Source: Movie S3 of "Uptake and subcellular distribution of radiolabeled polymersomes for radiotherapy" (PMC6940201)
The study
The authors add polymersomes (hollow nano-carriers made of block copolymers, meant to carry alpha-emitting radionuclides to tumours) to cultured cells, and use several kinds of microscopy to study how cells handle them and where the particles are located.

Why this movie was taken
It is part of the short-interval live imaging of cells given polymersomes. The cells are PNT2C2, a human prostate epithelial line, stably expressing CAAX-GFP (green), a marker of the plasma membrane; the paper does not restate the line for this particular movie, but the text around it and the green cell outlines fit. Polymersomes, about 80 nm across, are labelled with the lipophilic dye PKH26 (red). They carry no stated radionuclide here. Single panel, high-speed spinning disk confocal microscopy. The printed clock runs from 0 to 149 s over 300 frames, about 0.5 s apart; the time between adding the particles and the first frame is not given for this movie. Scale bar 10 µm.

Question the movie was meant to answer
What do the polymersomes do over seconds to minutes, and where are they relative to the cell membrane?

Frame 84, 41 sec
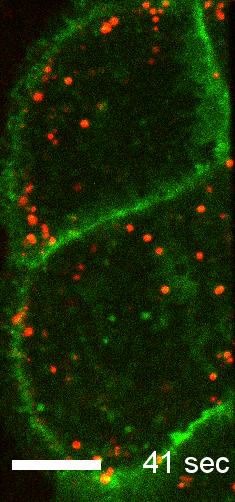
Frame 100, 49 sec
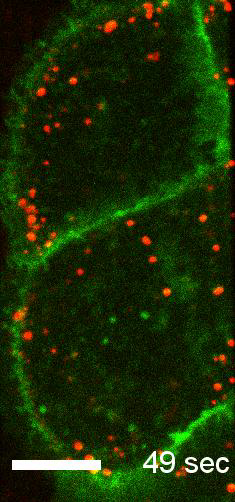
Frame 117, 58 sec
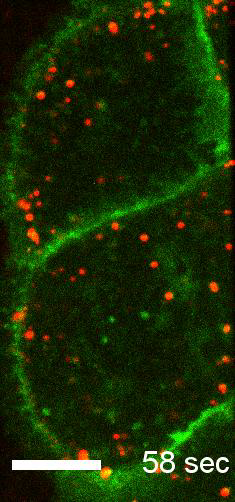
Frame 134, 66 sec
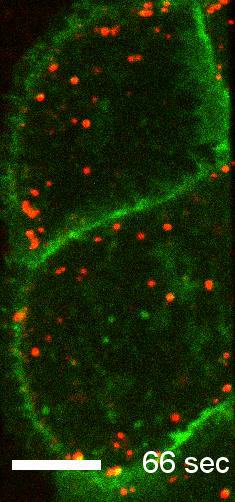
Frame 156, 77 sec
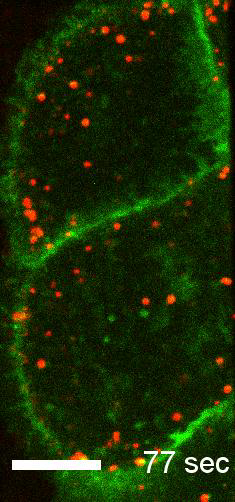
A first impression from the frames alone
One endosome crosses much of the cell by slow, one-way creep, then stalls. Seen across the sheets: what looks like one PKH26 spot moves away from the shared border from about 41 s to about 131 s, roughly 14 µm net by the scale bar, averaging near 0.15 µm/s. I see no clear long reversal. It then holds nearly still from about 132 to 145 s and shifts sideways by 149 s. The notes recorded this only as separate creeps of 1-2 µm. Its neighbours make bursts near 1 µm/s with pauses and reversals. Inference: this may be a different transport mode, such as opposing motors held in balance, myosin transport on actin, hitchhiking on another organelle, or riding a growing or sliding microtubule. From general knowledge, microtubule growth can be of similar speed. Identity across the sampled gaps is probable, not proven.

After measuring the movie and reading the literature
One particle creeps one way across a cell
Tracking every frame shows that one swallowed nanoparticle spot (1 of 264 tracks) really does travel about 14 micrometres one way across a cell, mostly slowly, but the authors already drew this path as track 1 of their Figure 3C, and neither its speed nor, once cut-off tracks are allowed for, its duration clearly demands a special mechanism.

What could not be tested comes first: Movie S3 has no microtubule, actin or ER label, so why this endosome creeps cannot be decided here.

The observation itself survives. One PKH26 spot in the lower cell can be followed through all 300 frames without a gap, never within 12 pixels of another bright spot. From 41 to 131 s it goes 14.0 um at a mean of 0.156 um/s and never backs up by more than 0.09 um. It then stalls for 13 s and slides sideways. Drift was negligible and neighbours did not move with it.

It is not one uniform creep. From 60 to 69 s the spot ran 3.65 um at 0.41 um/s, touching 0.88 um/s, then nearly paused for 17 s. The real creep is the later leg, 87-131 s: 7.6 um at 0.17 um/s. Only 6% of its one-second speeds fall to pause level, against 84% in the stall, so at this frame rate it is not a blur of bursts and stops.

A separate transport mode is not required. The same endosome is slow, fast and paused in turn. Its slow speed is near the typical track speed of 0.12 um/s, and only 44% of 256 tracks ever exceed 0.7 um/s, so the contrast with its neighbours is smaller than the first reader thought. Its run is the longest, or ties for longest, of 264 tracks. A crude tail test made that look unusual (P about 0.02), but allowing for runs cut off by track ends gives P = 0.16. Against my reading, the run would be exceptional by the stopping rates of S2 or S5 (P below 0.01), and no run over 40 s occurs in S2, S4 or S5, 0 of 3 movies. In the tubulin movie S4, one test found no clear tubulin under slow runs (9 of 15); a second found it for 25 of 33 slow windows, like the fast ones (90 of 138), but even that control is weak.

The source paper settles novelty. Figure 3C draws four tracks from this cell, and track 1 is this spot: same zigzag start, leftward vertex, long leg and final hook, with matching length. Figure 3D plots its speed over 30 s, staying below about 0.25 um/s. The text gives 0.2 to 1 um/s for the four and attributes motion to microtubules with pauses. It does not comment on the one-way course of track 1. Slow and fast segments within one endosome track are already published (PMC3167862).

Verdict: real, one example, ordinary in speed, already plotted by the authors.

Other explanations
1. Distinct slow mode (balanced opposing motors, slowed motor, drag on a large cargo), about 10%. For: steady 0.17 um/s for 44 s; very long by S2/S5 stopping rates. Against: the same spot moved faster 20 s earlier; speed is within the population range; opposing motors would normally give reversals (general knowledge), and the largest was 0.09 um. n = 1.
2. Riding a growing or sliding microtubule, or hitchhiking, about 8%. For: steady, speed like microtubule growth (general knowledge). Against: does not explain the 60-69 s run or the pauses. Untested: nothing labelled in S3. The large GFP-only spot it passes is left behind.
3. Myosin on actin, about 5%. For: plausible speed (general knowledge). Against: long path through the cell interior. Untested.
4. Bulk flow or drift, under 2%. Drift at most 0.25 px; neighbours go elsewhere or stay put.
5. Stitched identities, under 1%. Excluded by checks.

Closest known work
PMC6940201 (source; opened): same spot; path drawn in Fig 3C, 30 s of speed in Fig 3D. Left over: run length and steadiness, not analysed there.
PMC3167862 (opened in part; nearest other paper): Rab5 endosomes at 28 frames/s; bursts interrupted by slower translocations and pauses, several constant speeds within one track, and some microtubules that move slowly. Same: slow and fast segments in one track. Differs: much faster bursts, even the fastest segments about 1.4 um on average, no 44 s creep. Left as new: one example of a slow segment lasting 44 s.
PMC3447934 (opened in part): EGF quantum dots in A549 cells; directed phases separated by non-directed ones. No single long slow track in the parts read.
PMC8394768 (opened in part): slow and fast endosome sets; 'slow' there is subdiffusive, this creep is superdiffusive.
PMC9845747, PMC12937800, PMC10662051 (not opened; abstract openings only): stop-and-go and bidirectional vesicle motion.

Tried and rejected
Stitched identity: rejected. Drift and repeated frames: rejected. Cell flow: rejected by neighbours. Hidden pauses and bursts in the creep: not seen at 0.5-1 s resolution, with the stall as control; faster stepping cannot be seen. Fusion with or towing by the large GFP-only spot: it is left behind. Run length as evidence of a separate mode: P about 0.02 by a crude tail but 0.16 with cut-off runs allowed for, chosen after the fact, so not kept. Tubulin under slow runs in S4: no clear preference in the first test (9 of 15), a preference like the fast control in the second (25 of 33); low power, so only weak support. Brightness as size: dropped, red is saturated.

